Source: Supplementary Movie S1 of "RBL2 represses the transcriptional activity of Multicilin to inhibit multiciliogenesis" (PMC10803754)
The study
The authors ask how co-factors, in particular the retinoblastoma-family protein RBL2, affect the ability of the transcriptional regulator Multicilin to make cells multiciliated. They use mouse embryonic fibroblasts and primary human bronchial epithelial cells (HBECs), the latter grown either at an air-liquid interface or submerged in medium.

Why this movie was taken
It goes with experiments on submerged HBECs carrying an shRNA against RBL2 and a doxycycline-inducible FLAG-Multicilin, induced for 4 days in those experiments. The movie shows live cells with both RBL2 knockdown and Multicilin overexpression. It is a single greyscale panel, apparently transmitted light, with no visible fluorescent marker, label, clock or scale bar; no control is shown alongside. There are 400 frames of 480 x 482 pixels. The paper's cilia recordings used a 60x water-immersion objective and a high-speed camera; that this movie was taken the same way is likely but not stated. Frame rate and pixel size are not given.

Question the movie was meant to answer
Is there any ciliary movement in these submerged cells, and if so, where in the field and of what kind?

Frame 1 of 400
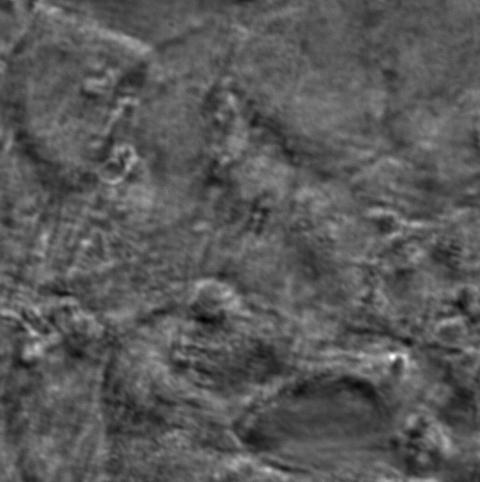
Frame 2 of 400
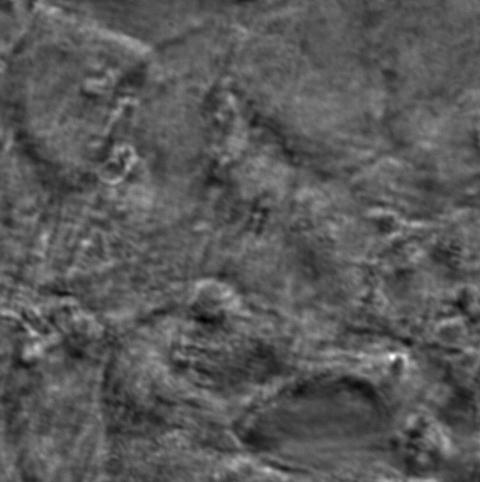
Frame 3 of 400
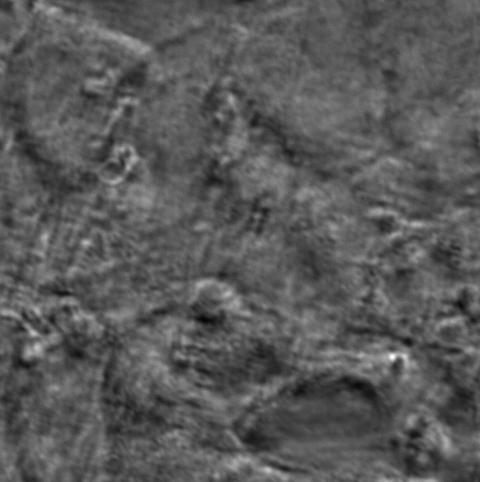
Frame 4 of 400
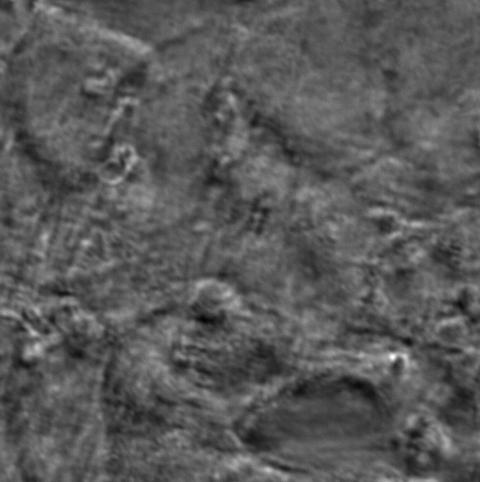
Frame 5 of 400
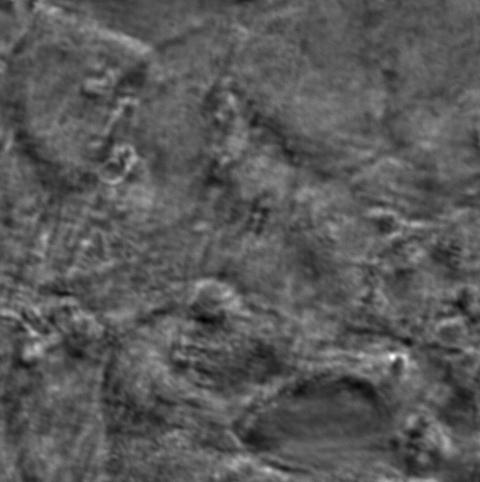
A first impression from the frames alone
One isolated patch beats in a submerged layer that is otherwise still. Slender marks in one patch about the size of an apical surface sweep out and back for all 400 frames, while the borders, domed body and smooth oval region stay fixed. Submersion normally restrains multiciliogenesis, so working axonemes here are notable. If every cell carried the knockdown and the inducible Multicilin, one responder among many suggests a threshold: Multicilin dose, residual RBL2, or an apical surface able to dock basal bodies. The thresholds are inference. The field may also have been chosen because it moved.

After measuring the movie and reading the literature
One patch of cilia moves among still neighbours
In the single movie of a submerged airway cell layer, one patch about the size of a cell top keeps sweeping fine threads back and forth while no second such patch is detected, and the paper's own staining already shows that only a few cells grow cilia under this treatment.

The tests that the threshold idea needs - control cultures, random fields, and per-cell Multicilin and RBL2 beside cilia - cannot be run here, and a test for regular beating came out negative. In the patch, 8 of 42 small windows showed a significant rhythm, against 5 of 42 elsewhere, and rebounds in autocorrelation were no commoner in the patch (7 against 11 of 42). The tests did find artificial oscillations, though these were simpler than moving threads. I can therefore say that the patch moves by repeated sweeps, but not that it keeps a regular beat.

The movement itself is real. After removal of a vibration shared by the whole picture, 1 patch in 1 movie stands out, with power in the slow-sweep band 316 times the field median. Thin threads go out and back by roughly 10-16 pixels in all ten blocks of the movie. Many other spots wander or jitter like granules, so the layer is not perfectly still. Threads more than about five pixels apart show no measurable synchrony.

No second such patch was found, but this negative has limits. Copies of the patch added elsewhere were found 15 of 15 times at half contrast, 2 of 15 at 30%, and never at 20%. Faint or out-of-focus motion could be missed, and motionless cilia would not be seen.

The likeliest identity is one induced multiciliated cell with uncoordinated cilia. That rests on the motion, the caption and Figure 6e, where a few ciliated cells lie among well over a hundred nuclei. That it is one cell is inferred from size.

The source already holds the essential result: 'some cells' with axonemes only in the combined treatment, with this movie cited for beating, and the statement that Multicilin does not act evenly across a population. Earlier, fewer than 10% of fibroblasts responded significantly to Multicilin alone, and submerged human airway cells treated with inhibitors are known to have beating cilia. What is left is one measured field.

Why only one patch moves is untested. Uneven FLAG, about 40% TP73-positive nuclei and few ciliated cells suggest loss at several steps, but these are separate panels. Dose, timing, apical competence and residual RBL2 remain open. The cilia recordings were of fields 'with beating cilia', so choice of field may exaggerate or hide rarity. I keep the movement, leave the rhythm unproved and the cause undecided, and score it low.

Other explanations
1. Field chosen because it held a moving patch: about 80% likely to contribute. For: CBF fields were random fields 'with beating cilia'; one clip shown. Affects rarity, not the patch.
2. Neighbours ciliated but immotile, faint or out of focus: about 15%. For: copies at 20% contrast or less found 0/15. Against: Fig. 6e has few ciliated cells.
3. Uneven Multicilin dose or delivery: about 50% as contributor. For: uneven FLAG; the passages read give MOI 20 and puromycin for the shRNA but no selection for the Multicilin vector. No per-cell link to cilia.
4. Timing (cells still assembling at day 4): about 50% as contributor. For: in Fig. 6e some pericentrin-bright cells have little acetylated tubulin (by eye). Untested.
5. Residual RBL2: about 20%. Against: RBL2 almost absent by western in shRBL2 lanes, but this is bulk and the raw blot file labels one donor.
6. Threads are other surface protrusions, or cilia moved irregularly rather than beating: about 10%. For: rhythm test negative. Against: caption and sustained repeated sweeps.
7. Spontaneous or carried-over ciliated cell: about 7%. For: no control movie. Against: text says cilia only in the combination.
8. Vibration, drift, granules or compression: under 2%.

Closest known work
Nearest: PMC10803754 (source, opened): same movie and treatment; states beating and 'some cells', pictures sparse ciliated cells. Left as new: only the measurement that 1 patch moves in this field, within a stated detection limit.
PMC6098136 (opened): Multicilin alone gives significant centriole increase in fewer than 10% of fibroblasts; with E2f4VP16 most infected cells respond. Same: uneven response relieved by a co-factor change. Differs: fibroblasts; no beating in passages read.
PMC13130688 (opened): submerged human nasal cultures with Notch and BMP inhibition have motile cilia with CBF not significantly different from ALI. Differs: small molecules, longer culture.
PMC4999520 (opened): submersion reduces multiciliogenesis in mouse tracheal cells; Notch blockade restores it. Differs: no RBL2 or Multicilin manipulation in passages read.
PMC5987713 (opened): GFP-Multicilin raises the ciliated/secretory ratio in human airway cells at ALI. Differs: ALI.

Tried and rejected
Regular shared beat: tested and not supported. Drift, flicker, frozen frames and vibration as cause of the patch: rejected. Second moving patch: 0 found, with all copies detected at 50% contrast but few at 30%; the left clump (x 48, y 326) and bright spot (x 219, y 118) are slow or broadband. Faster beating elsewhere: no compact patch stands out in any band. Net flow direction: mean near zero, mild horizontal bias only. Beat rate in hertz, or 'slow' relative to the 9-10 Hz of Fig. 4g: impossible without a frame rate. My first ratio-based injection test was insensitive, so an area test was added.

